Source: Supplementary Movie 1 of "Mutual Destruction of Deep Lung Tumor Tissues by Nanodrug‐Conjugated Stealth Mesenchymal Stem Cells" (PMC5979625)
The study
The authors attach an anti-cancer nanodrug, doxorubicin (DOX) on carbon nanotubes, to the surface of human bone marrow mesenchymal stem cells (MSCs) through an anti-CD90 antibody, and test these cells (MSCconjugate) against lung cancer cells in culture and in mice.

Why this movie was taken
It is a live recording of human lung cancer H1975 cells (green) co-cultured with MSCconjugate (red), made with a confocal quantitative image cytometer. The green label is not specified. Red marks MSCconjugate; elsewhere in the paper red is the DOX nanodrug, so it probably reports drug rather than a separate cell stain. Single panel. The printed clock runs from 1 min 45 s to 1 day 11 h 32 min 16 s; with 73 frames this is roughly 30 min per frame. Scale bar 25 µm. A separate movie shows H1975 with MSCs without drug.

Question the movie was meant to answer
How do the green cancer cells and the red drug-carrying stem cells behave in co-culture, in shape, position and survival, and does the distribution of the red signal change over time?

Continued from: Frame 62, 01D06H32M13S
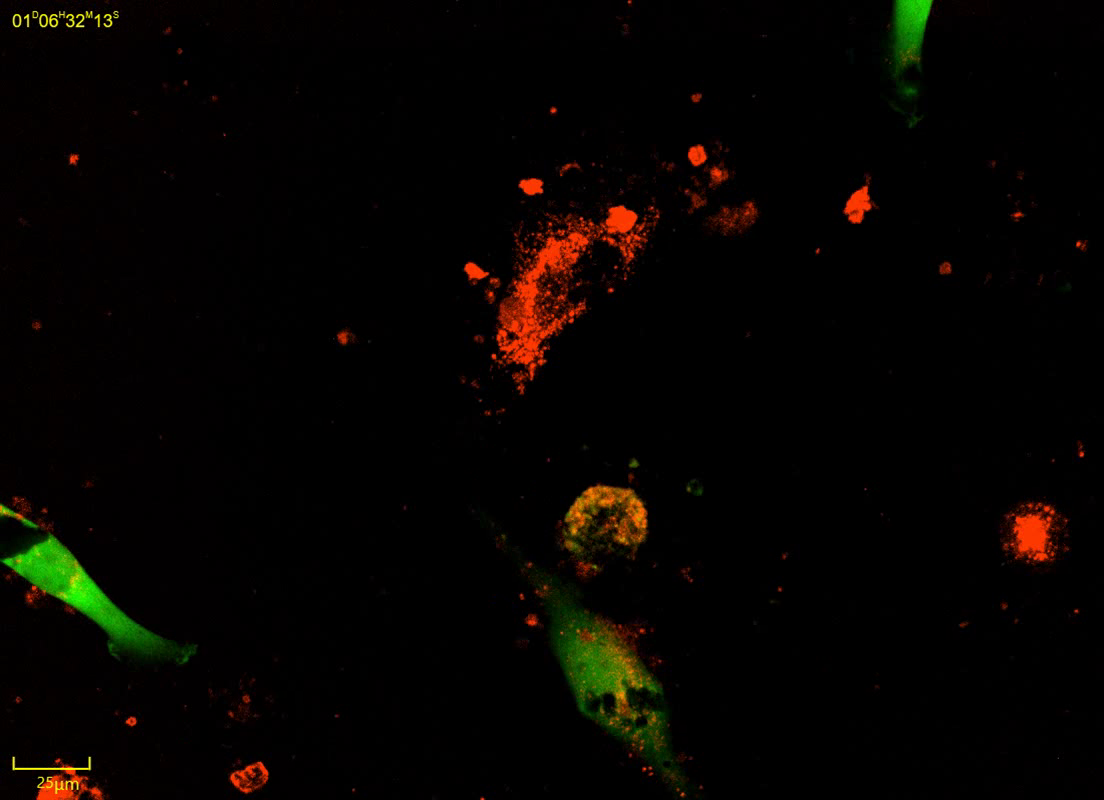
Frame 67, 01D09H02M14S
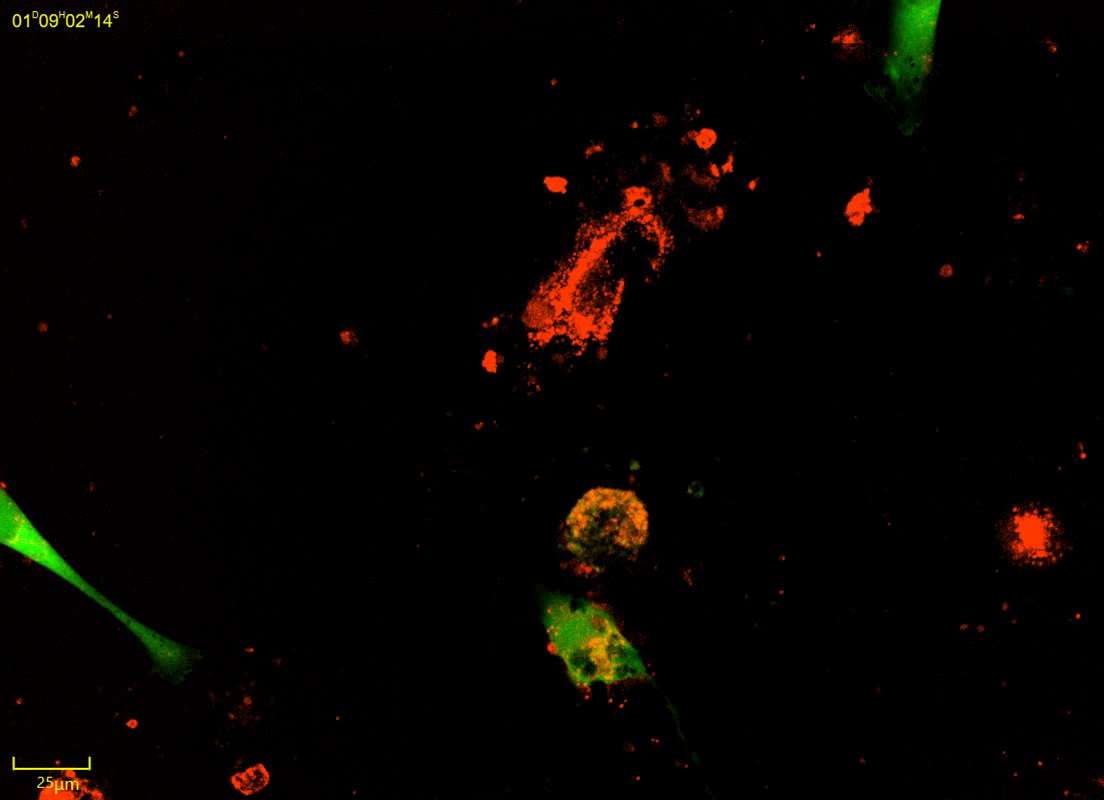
The cancer cell below the older ghost is now losing its spread shape, the step that came before both earlier deaths. It pulls in its upper process by 08h, then its lower tail, leaving an angular body about 40 µm long with a thin thread that looks like a retraction fibre. Drug puncta and vacuoles crowd into the shrinking cytoplasm, though puncta are now too dense to judge the nucleus. Failing adhesions under myosin tension would explain this; label is retained and no blebs appear, so death is not yet shown.

The left MSC advances its cargo, the rear moving roughly 15 to 20 µm and the front less. The upper cancer cell's drug-bearing remains shift about 8 µm toward it while nearby debris stays put, suggesting contact and tugging, perhaps early clearance. Its large clump opens into a ring, through reorientation or wrapping around a vacuole.

The left-edge cancer cell migrates outward, stretching a process behind a held tip, so it remains motile. The top cell gains small vacuoles. Ghosts and the rounded right MSC barely change.

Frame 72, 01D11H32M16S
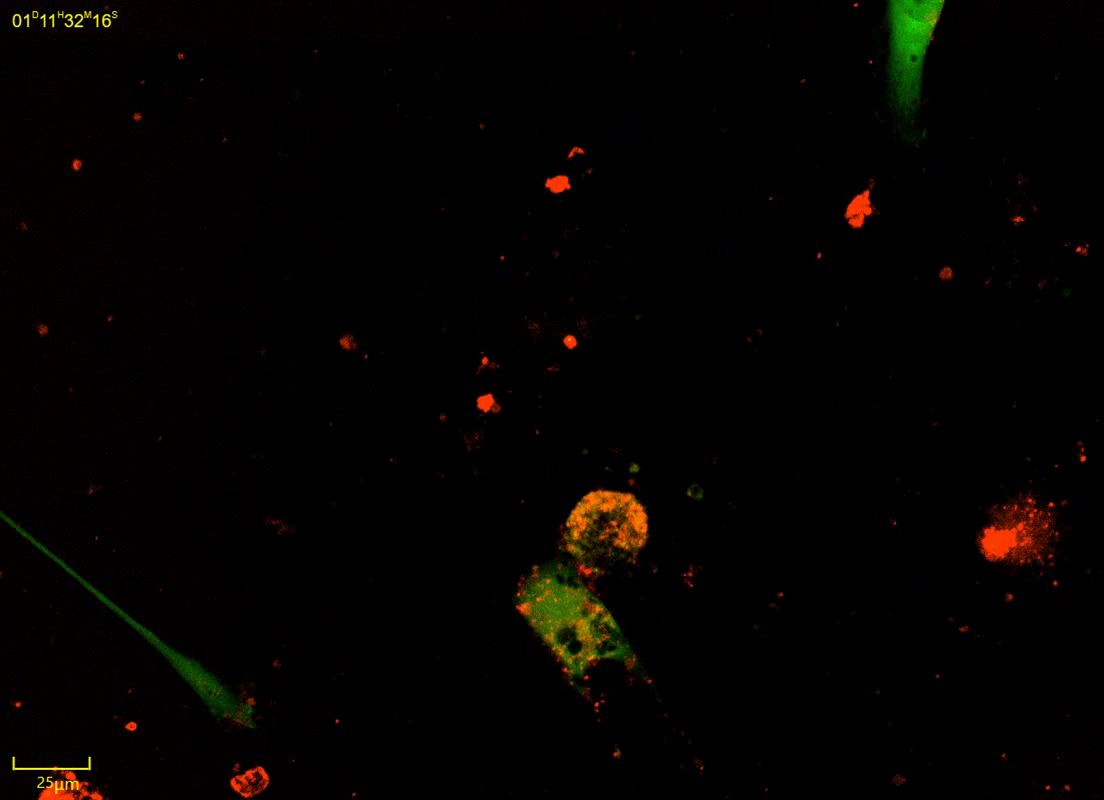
The left MSC loses nearly all its visible drug signal. It extends its lower side by 09h30, carrying a clump about 15 µm, then its puncta thin by 10h, shrink to a lower patch by 10h30 and are almost gone by 11h. Neighbouring clumps and ghosts stay sharp, so field-wide defocus or bleaching is unlikely. The cell probably rounds up or lifts out of the plane; detachment, death or drug loss remain possible. Most of the upper cancer cell's drug remnants vanish too, as if attached to or engulfed by it.

The cancer cell below the older ghost re-spreads its left flank by about 9 µm, so my suggestion that its retraction preceded death was premature. It stays vacuolated, labelled and unblebbed. The left-edge cell advances its tip about 28 µm, so that tip is no longer held. The right MSC shifts its cargo to one side, remaining active.

The movie ends with two clear cancer-cell deaths, abundant punctate drug and no demonstrated nuclear delivery; causation needs the drug-free control.

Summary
MSCs act as motile carriers of doxorubicin nanotubes, and cancer cells take up or bind drug-bearing material. The right MSC crawled about 75 µm by 11h, then nearly stopped and later tightened into a round cluster. By 13h the left MSC's load formed a perinuclear crescent, suggesting endosomal cargo, and it worked its way toward the upper cancer cell. Cancer cells stayed motile; the central one's perinuclear puncta signal rose several-fold in the first 8 hours, and some cells probably took in clumps.

Large vacuoles filled the upper cancer cell by 8h30; small ones marked the central cell by about 03h. A cell at the lower-left edge blebbed and swelled between 05h and 11h and probably died, mostly out of field. The central cell gained large voids at 16h, retracted, collapsed and blebbed at 18h30, swelled by 21h and lost its label by 21h30, so its membrane probably ruptured. The upper cell rounded up at 24–26h, collapsed between 28h30 and 29h, and lost its label by 30h with little swelling. Both left punctate drug remnants.

Three other tracked cancer cells were still labelled when last seen, though the one below the ghost became vacuolated and partly retracted. By 35h the left MSC's puncta had almost vanished, while the right MSC's remained.

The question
The movie answers partly. Behaviour is clear: MSCs and cancer cells migrate and change shape, and two cancer cells clearly die. The left MSC's leading drug clump came within about 10 µm of the central cell, after its voids had appeared, and about 17 µm of the upper one before they collapsed; with MSC bodies unlabelled, contact can be neither shown nor excluded. Drug distribution also changes: cargo moves with MSCs, collects in cancer-cell cytoplasm and persists in ghosts, while the left MSC's puncta disappear late. A diffuse rise over the central nucleus just before collapse could be released drug or out-of-focus puncta.

It does not show drug passing from an MSC into a cancer cell. Free aggregates and puncta were present at 00h01, and drug-bearing material drifted through. MSC survival is uncertain without a body stain. In the separate drug-free movie most cancer cells stay spread and labelled for 35 hours with almost no drug-channel puncta, which supports a drug or nanotube effect, but at least two bleb and fragment there too, so blebbing death is not specific. Few cells here, and the control's lower magnification, leave causation open.

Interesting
1. Drug-rimmed vacuoles persisted for about 20 hours in the upper cancer cell before death, and the cell below the ghost, vacuolated from the first frame, survived. They could be macropinosomes or swollen, nanotube-loaded endolysosomes; in other cancer cells, runaway macropinosome swelling ends in membrane rupture without apoptosis [PMC4329815]. Their presence is certain, their identity is not. Dextran uptake, LAMP1 and galectin-3 reporters could separate macropinocytosis, swelling and lysosomal rupture, with empty nanotubes and free doxorubicin as controls.

2. The central cell's largest blebs seemed to rejoin the core before it swelled and burst, suggesting interrupted apoptotic fragmentation followed by secondary necrosis. I am fairly confident of the sequence, less of reabsorption. Annexin V, a caspase-3 reporter, a membrane-impermeant DNA dye and z-stacks would test it.

3. Drug puncta outlasted loss of the cell label, here and in a second co-culture movie, and most upper-cell remnants later vanished alongside the left MSC's signal. Drug may stay carrier-bound in corpses and be cleared or recycled by MSCs. Retention is clear; clearance is speculative. Separately labelled nanotubes, doxorubicin lifetime imaging and an MSC membrane stain would distinguish these.

